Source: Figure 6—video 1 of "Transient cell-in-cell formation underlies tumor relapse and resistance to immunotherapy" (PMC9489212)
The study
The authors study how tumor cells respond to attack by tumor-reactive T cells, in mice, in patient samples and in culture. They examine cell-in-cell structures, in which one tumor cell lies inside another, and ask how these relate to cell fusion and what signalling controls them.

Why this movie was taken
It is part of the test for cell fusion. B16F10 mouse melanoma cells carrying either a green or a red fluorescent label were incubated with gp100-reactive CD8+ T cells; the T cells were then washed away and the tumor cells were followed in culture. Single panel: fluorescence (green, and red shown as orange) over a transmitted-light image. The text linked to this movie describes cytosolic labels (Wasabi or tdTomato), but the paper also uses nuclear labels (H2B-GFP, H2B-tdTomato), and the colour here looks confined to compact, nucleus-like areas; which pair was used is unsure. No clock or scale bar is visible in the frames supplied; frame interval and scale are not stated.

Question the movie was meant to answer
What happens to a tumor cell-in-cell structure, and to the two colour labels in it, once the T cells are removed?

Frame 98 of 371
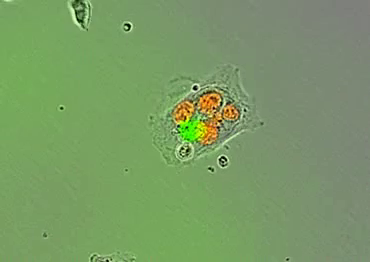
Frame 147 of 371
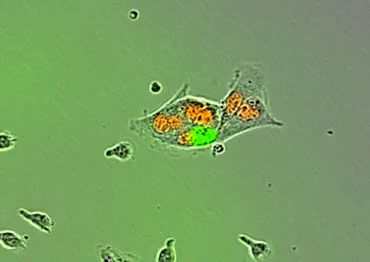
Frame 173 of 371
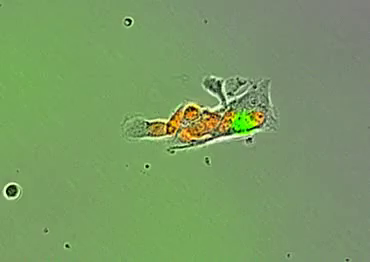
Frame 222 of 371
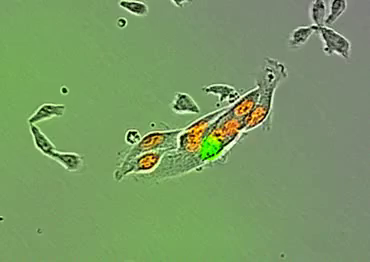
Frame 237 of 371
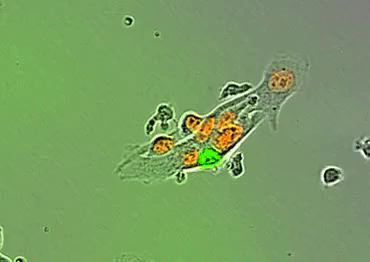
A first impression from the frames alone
The only green-labelled nucleus never divides while all four tdTomato nuclei do. Frames: the green signal stays one large body with dark nucleolus-like spots and never forms a plate or pair, whereas every tdTomato nucleus divides by 135. Inference: its cell may be arrested by T-cell damage, by having hosted other cells, or by polyploidy. In other systems host cells can fail division when an inner cell blocks the cleavage furrow. It is one nucleus, its signal is saturated, and the green construct itself could slow cycling.

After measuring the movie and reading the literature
Green nucleus undivided, but film too short
In a tumour-cell cluster filmed after T-cell attack, the single green nucleus did not divide while four red ones each divided once, but the film lasts only about 16 hours, roughly one cell cycle, so it does not show that the green cell had stopped dividing.

The observation holds: 0 of 1 green nucleus and 4 of 4 red nuclei divide, in one structure. The interpretation, arrest, cannot be tested here. That would need cycle markers, a membrane label, many structures and a longer film.

The green nucleus stays one rounded body with dark spots throughout, with no plate and no pair. Three red divisions show clear plates or separating pairs; the earliest is less sharp. They leave eight red nuclei.

The supplied frames lack a clock. The file repeats each picture three or four times, so it holds 99 distinct pictures. A supplementary figure prints timed stills of the same field, which fit ten minutes per picture. The film therefore lasts about 16 hours and the red divisions fall at about 3 to 6 hours. In another movie one red lineage took about 15 hours between divisions. The green cell was watched for about one cycle. The red daughters were not seen to divide again in ten hours, and three lone cells of both colours elsewhere stay undivided for most or all of 20 hours.

Evidence against a purely ordinary reading: if the cycle were 15 hours, a randomly timed cell would miss division in only 4 to 11% of cases, rising to about 25 to 29% at 20 hours. Slowing is therefore possible. The paper also shows more cleaved caspase in outer than inner cells, and this nucleus begins as a peripheral crescent like an outer cell's. Host position is inferred.

Other movies cut both ways. Two green-labelled cells divide, so the label is not a general block. One green cell in Figure 2-video 2 never divides in about 66 hours and takes in red cells. It was, however, already undivided for 25 to 30 hours before that, so slow cells may become hosts rather than hosting stopping the cycle.

The paper uses the movie to argue against fusion; in the figures and text I opened it does not count divisions by position. The nearest opened paper, PMC5505699, already reports division failure in hosts; others report lengthened host mitosis and division of inner cells. Nothing new is shown here. I classify it as real but ordinary: most simply, a short recording of one nucleus. "Already known" refers to the host effect it might illustrate, which this movie does not demonstrate.

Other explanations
1. Lasting arrest or slowing from T-cell attack, about 15%. For: Fig. 5J shows outer cells with more cleaved caspase than inner cells, and granzyme is largely limited to the outer cell. Against: nucleus intact, no marker; this cell's position is inferred.
2. Hosting inner cells blocks or delays division, about 12%. For: green begins as a peripheral crescent, as in an outer cell; the Fig. 2-video 2 host stays undivided with inner cells. Against: that cell was already undivided for ~25-30 h before hosting; the published effect is failed or slow cytokinesis with extra nuclei, and no mitosis is entered here.
3. Green construct slows cycling, about 4%. Against: two green-labelled cells divide, one bright in Fig. 2-video 1 and one faint in Fig. 3-video 1. A dose effect is not excluded.
4. Polyploidy, about 3%. Green median 463 px late against roughly 300-430 px for isolated late red nuclei; saturation and blooming prevent a reading.
5. Mitosis missed, about 1%. Sampling is 10 min, red mitoses are caught, and one green body remains at the end.

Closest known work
Nearest: PMC5505699 (opened), mitotic entosis. It cites outer cells as prone to division failure and finds hosts more often multinucleate. Same: effect of an inner cell on host division. Differs: failed abscission, scored in many cells.
PMC9816111 (opened): cells with an inner cell spend longer in mitosis (76 against 55 min) with abnormal cytokinesis; outer-cell cycle exit is named as open. Differs: brain progenitors, and hosts do enter mitosis.
PMC9102690 (opened): review; inner cells can divide inside hosts (9% MCF7, 0.8% MCF10A) and hosts become aneuploid.
PMC9489212 (opened): source paper; no division scoring by position.
Krajcovic 2011 and Mackay 2018 known only through these citations, not opened.
Left as new: nothing shown; only the untested question whether hosts fail to enter mitosis at all.

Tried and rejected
Hidden green mitosis by area, component count and dark spots: none found. An apparent green one-to-two event at upper left of Fig. 2-video 1 was rejected as a division because separate green nuclei had merged into one rounded cell just before. The binucleate green host of Fig. 2-video 2 was not used as failed division because two green lobes were present before rounding. A one-to-two change in another Fig. 2-video 1 green cell (f189-195) was not counted, since no plate was seen. Automatic masking failed on the green control. Green intensity as a DNA measure rejected for saturation. No usable published B16F10 cycle length found.

